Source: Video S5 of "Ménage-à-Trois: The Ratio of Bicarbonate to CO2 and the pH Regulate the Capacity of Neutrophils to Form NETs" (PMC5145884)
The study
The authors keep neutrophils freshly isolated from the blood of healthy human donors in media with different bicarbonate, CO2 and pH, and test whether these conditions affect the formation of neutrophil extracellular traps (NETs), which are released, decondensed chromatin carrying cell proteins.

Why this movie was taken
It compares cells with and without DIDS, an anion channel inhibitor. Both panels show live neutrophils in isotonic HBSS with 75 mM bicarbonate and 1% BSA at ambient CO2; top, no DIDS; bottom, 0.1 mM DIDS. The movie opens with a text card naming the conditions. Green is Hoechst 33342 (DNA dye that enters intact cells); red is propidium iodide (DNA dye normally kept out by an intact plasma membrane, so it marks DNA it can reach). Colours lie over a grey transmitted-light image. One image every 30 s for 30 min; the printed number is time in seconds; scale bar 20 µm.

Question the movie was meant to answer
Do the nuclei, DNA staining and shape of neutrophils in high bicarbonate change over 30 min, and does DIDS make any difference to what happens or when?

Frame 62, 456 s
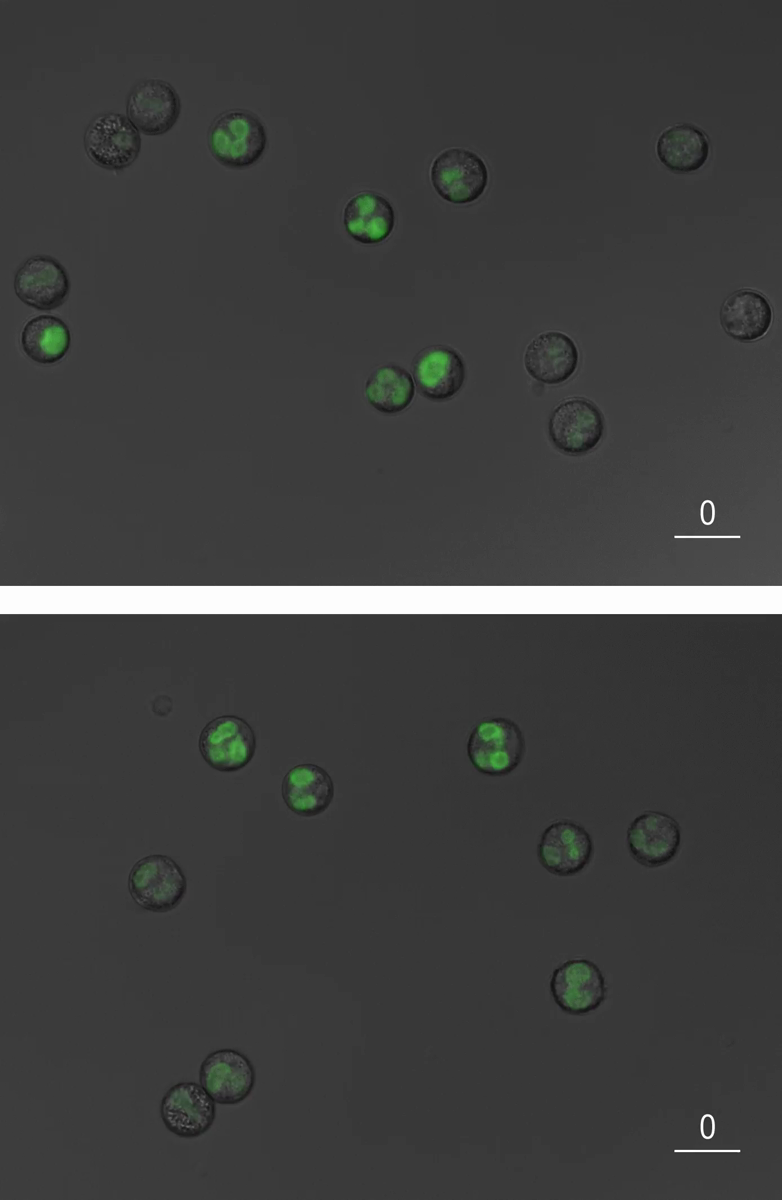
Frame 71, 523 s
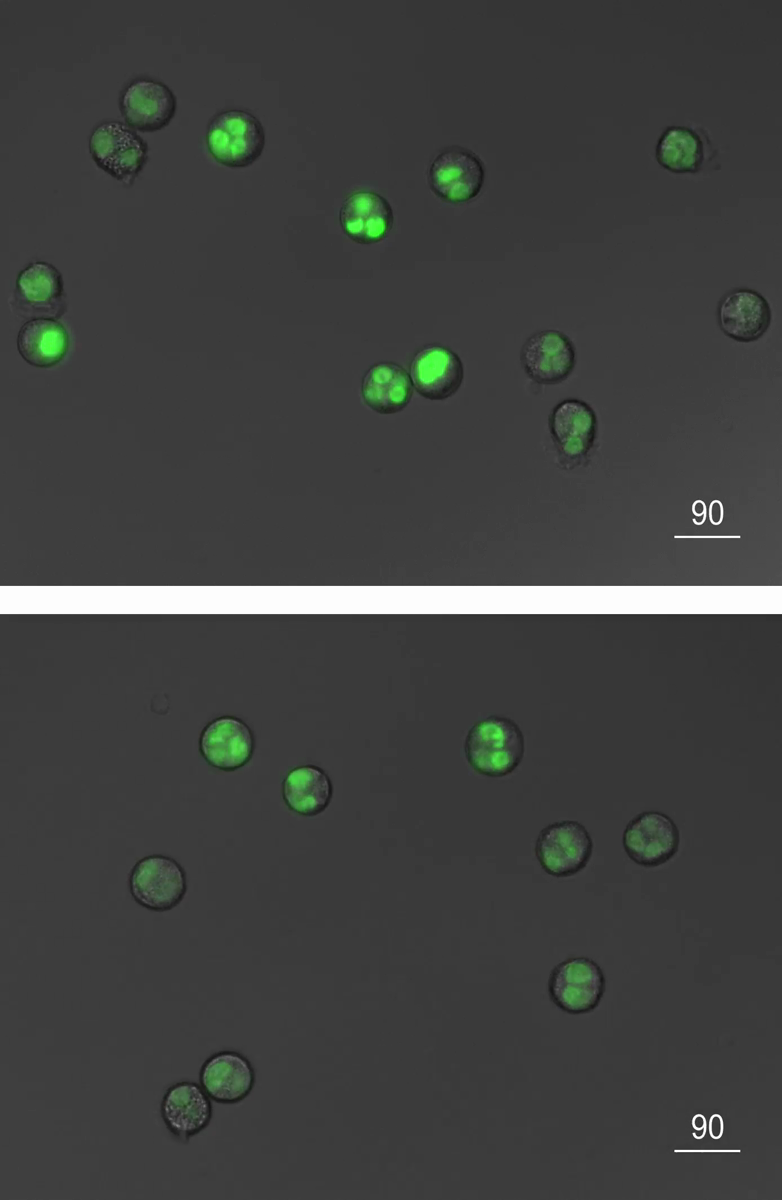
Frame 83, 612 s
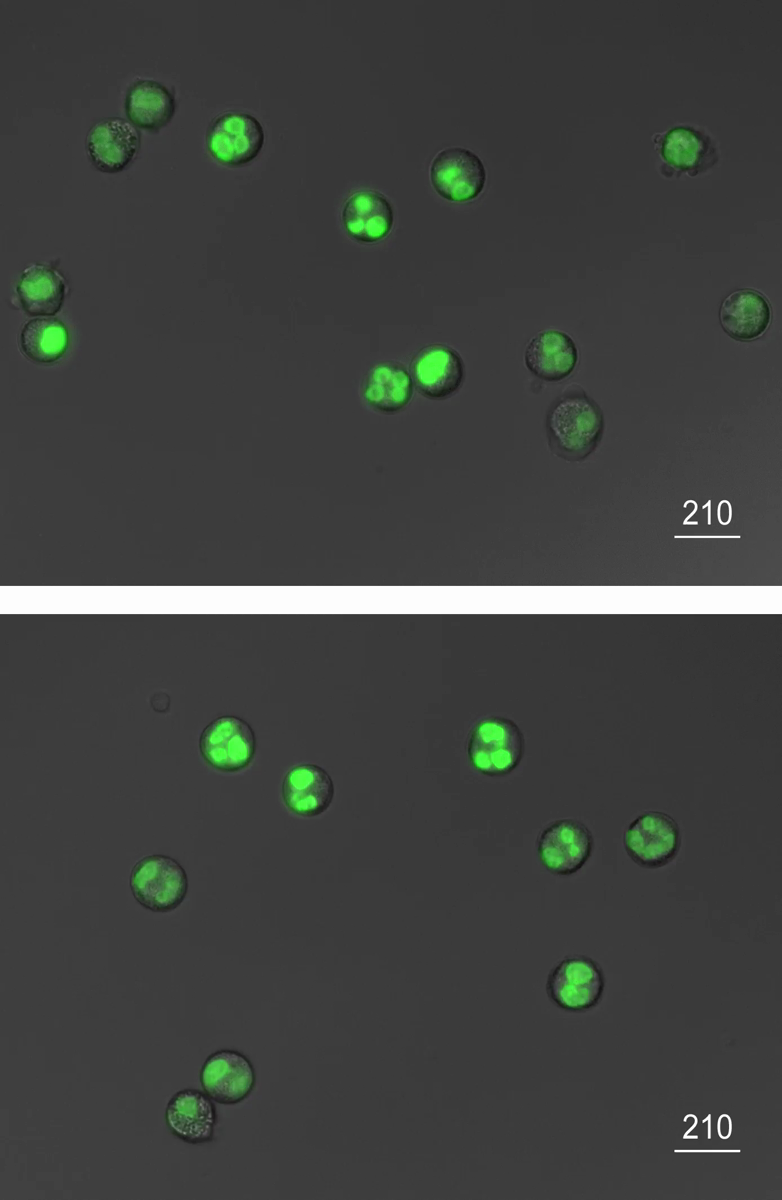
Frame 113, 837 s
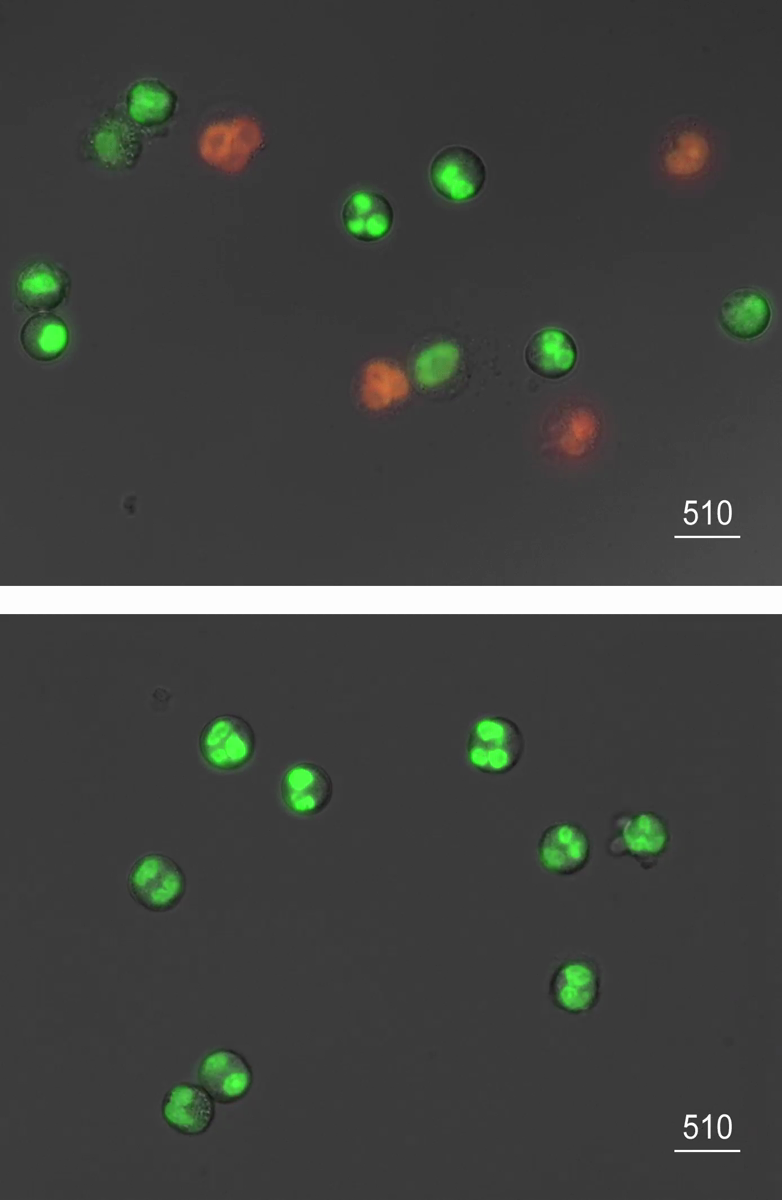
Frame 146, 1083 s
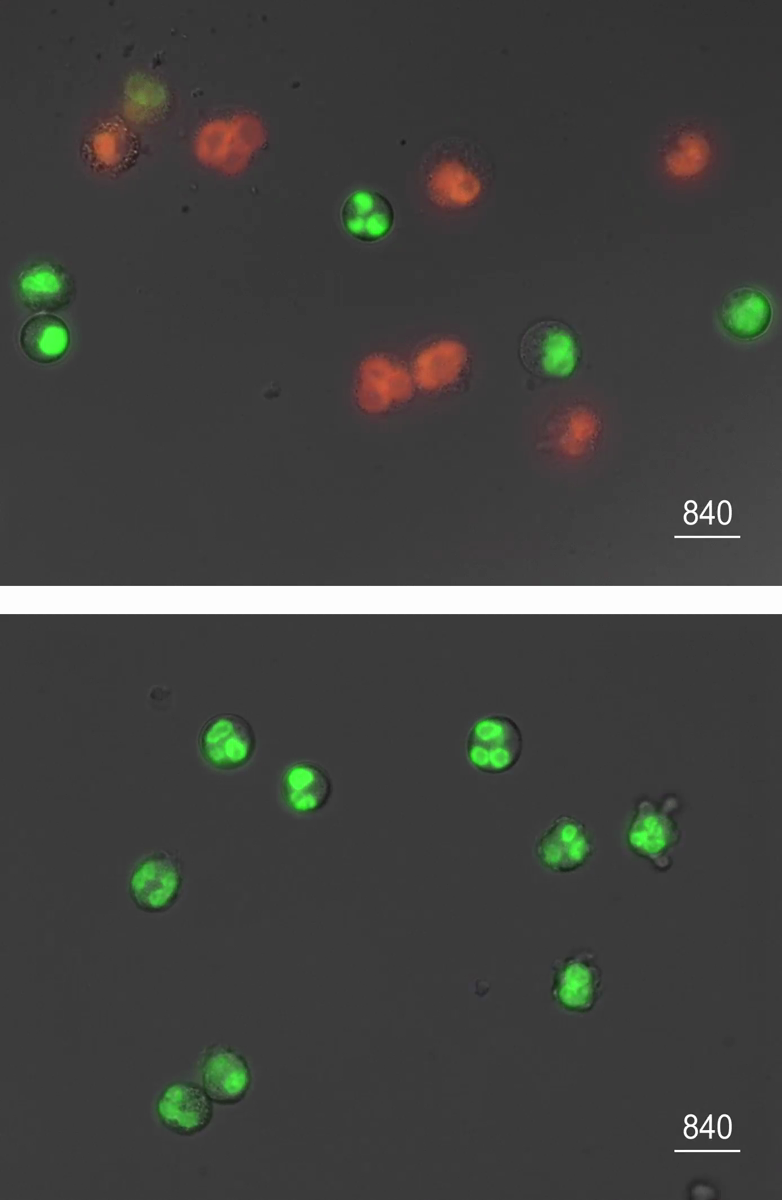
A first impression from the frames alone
Shape history, more than DIDS, predicts how far chromatin swells after lysis. Seen: the four untreated cells that changed shape by 90 s end with nuclei about 11-16 µm across, while the six that stayed round until lysis reach about 20-24 µm. DIDS cells that blebbed or ruffled also stay smaller (12-14 µm at five minutes) than two smooth ones (15 and 18 µm). The split largely persists at equal time after lysis. Inference: early activation may commit chromatin to a less swellable state, through granule proteases, calcium history, histone modification or a nucleus still tethered by cytoskeleton. A blebbed cell's smaller ghost could also simply confine the nucleus. Few cells and one field per condition, with hand-estimated widths.

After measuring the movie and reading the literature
Cells that bleb early swell less afterwards
In one field of untreated human neutrophils dying in bicarbonate-rich medium, the four cells that ruffled or blebbed early all had smaller nuclei five minutes after their membrane gave way than the seven others, but the cells already differed in dye uptake and nuclear size before bursting, so shape may only mark a cell type or state.

Three tests this claim needs could not be made: a second field or donor, blind scoring on many cells, and a marker separating eosinophils from neutrophils. The only other-movie test found no relation (S3 rho 0.06, n=98; S4 0.12, n=26), though on adherent cells at ten-minute intervals and without a positive control.

When neutrophils sit in 75 mM bicarbonate, most die within half an hour: the membrane gives way, propidium reaches the DNA, and the lobed nucleus swells. The first reader proposed that cells which moved or blebbed beforehand swell less. Video S1 is the same field as the untreated panel at higher resolution, so it improves measurement but is no repeat. I outlined each nucleus and aligned cells to their own dye entry. Five minutes later 4 of 4 early shape-changers measured 77-118 µm² and 7 of 7 others 133-237 µm² (p=0.006). Lysis time does not differ. One of those seven, B, blebs later; moving it across leaves one overlapping pair. In DIDS, three changers (110-137 µm²) lie below two smooth cells (174, 251) but meet a third, h (134); p=0.2.

An automatic score of outline irregularity before lysis agrees, rho -0.83 in 11 untreated and in 6 DIDS cells. Other versions are weaker: a fixed early window gives +0.83 in DIDS, where blebbing comes later. DIDS has little measured effect on area at matched time (1.13-fold), but six cells cannot exclude one; it plainly delays lysis, as the authors say.

What is seen is an association. Its cause is untested. The classes differed before lysis: changers stained slowly with Hoechst and, when untreated, had smaller nuclei. Adjusting for both cuts the shape effect to 0.80-fold (p=0.051), and fold swelling over each cell's own nucleus does not separate significantly. One cell per panel, full of coarse bright granules, looks like an eosinophil. I therefore read shape as a marker of a pre-existing state or cell type. G and L enlarge late and are still growing, so slow swelling fits as well as a lower limit. Confinement is unlikely: several compact nuclei lie in ghosts with room to spare.

In the paper, Figures 1 and 9 show bulk DNA signal and fixed fields; the text reports reduction and delay by DIDS, not single-cell shape history. Supplementary figures were unavailable. The nearest paper opened follows chromatin area in single, mainly PMA-treated cells; the passages read do not link pre-lysis blebbing to reduced swelling. That association, in these few cells, is all that remains new.

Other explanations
1. Early activation itself (calcium, protease, histone change, cytoskeletal tether) restrains chromatin: about 20%. For: order of events, residual effect after adjustment. Against: no calcium, citH3, elastase or actin readout in this movie; Hoechst difference already present at 60-120 s. Untestable here.
2. Starting nuclear size or projection: about 10%. For: pre-lysis area rho 0.70 untreated; fold change separates weakly. Against: shape survives adjustment for area alone (0.73-fold, p=0.015).
3. Ghost confines the nucleus: about 5%. Against: in A, F, e, f the nucleus fills only part of a visible ghost (judged by eye).
4. Chance or scoring bias: about 5%. Small n, one field per condition, unblinded classes; the automatic outline score agrees in its main form but not in every window.
5. Time since lysis: rejected as full explanation, the gap is present at matched times. Threshold choice and dimming: unlikely, since each cell is thresholded relative to itself and 40/60% give the same order. Focus cannot be tested.

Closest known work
PMC6138659 (opened, keyword passages), the nearest: single-cell chromatin area over time; early filopodia and flattening, then rounding; swelling as physical driver; actin inhibitors reduce NETs mainly in the early phase. Differs: PMA mainly, chromatin expands before membrane rupture, no comparison of blebbing and round cells in the passages read. What is left as new: the within-field association of pre-lysis activity with smaller nuclei after lysis in bicarbonate.
PMC10418979 (listing and abstract opening only): shape change early after activator, then nuclear swelling, as a sequence.
PMC5767187, PMC5816902 (abstract openings only): alkaline pH promotes NETosis; no shape history in what I saw.
PMC7502743 (listing only): early actin disassembly. PMC7132277 not available. PMC6153332 opened, no relevant passage returned.

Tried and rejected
First outline scripts failed or returned nothing, rewritten; first DIDS outline scoring was blank from an erosion bug, fixed; first crops vertically offset, fixed in a check. S3 and S4 test: pre-dye elongation v nuclear area 30 min after dye onset, S3 bottom rho 0.06 (n=98), S4 bottom 0.12 (n=26), top panels -0.34 (n=18) and -0.10 (n=10), none significant. Montages show many cells already flattened or lysed in the frame before dye onset and some mis-tracked events, and no positive control, so this null neither supports nor fairly refutes the claim. Ghost confinement and unequal time since lysis rejected as main explanations.

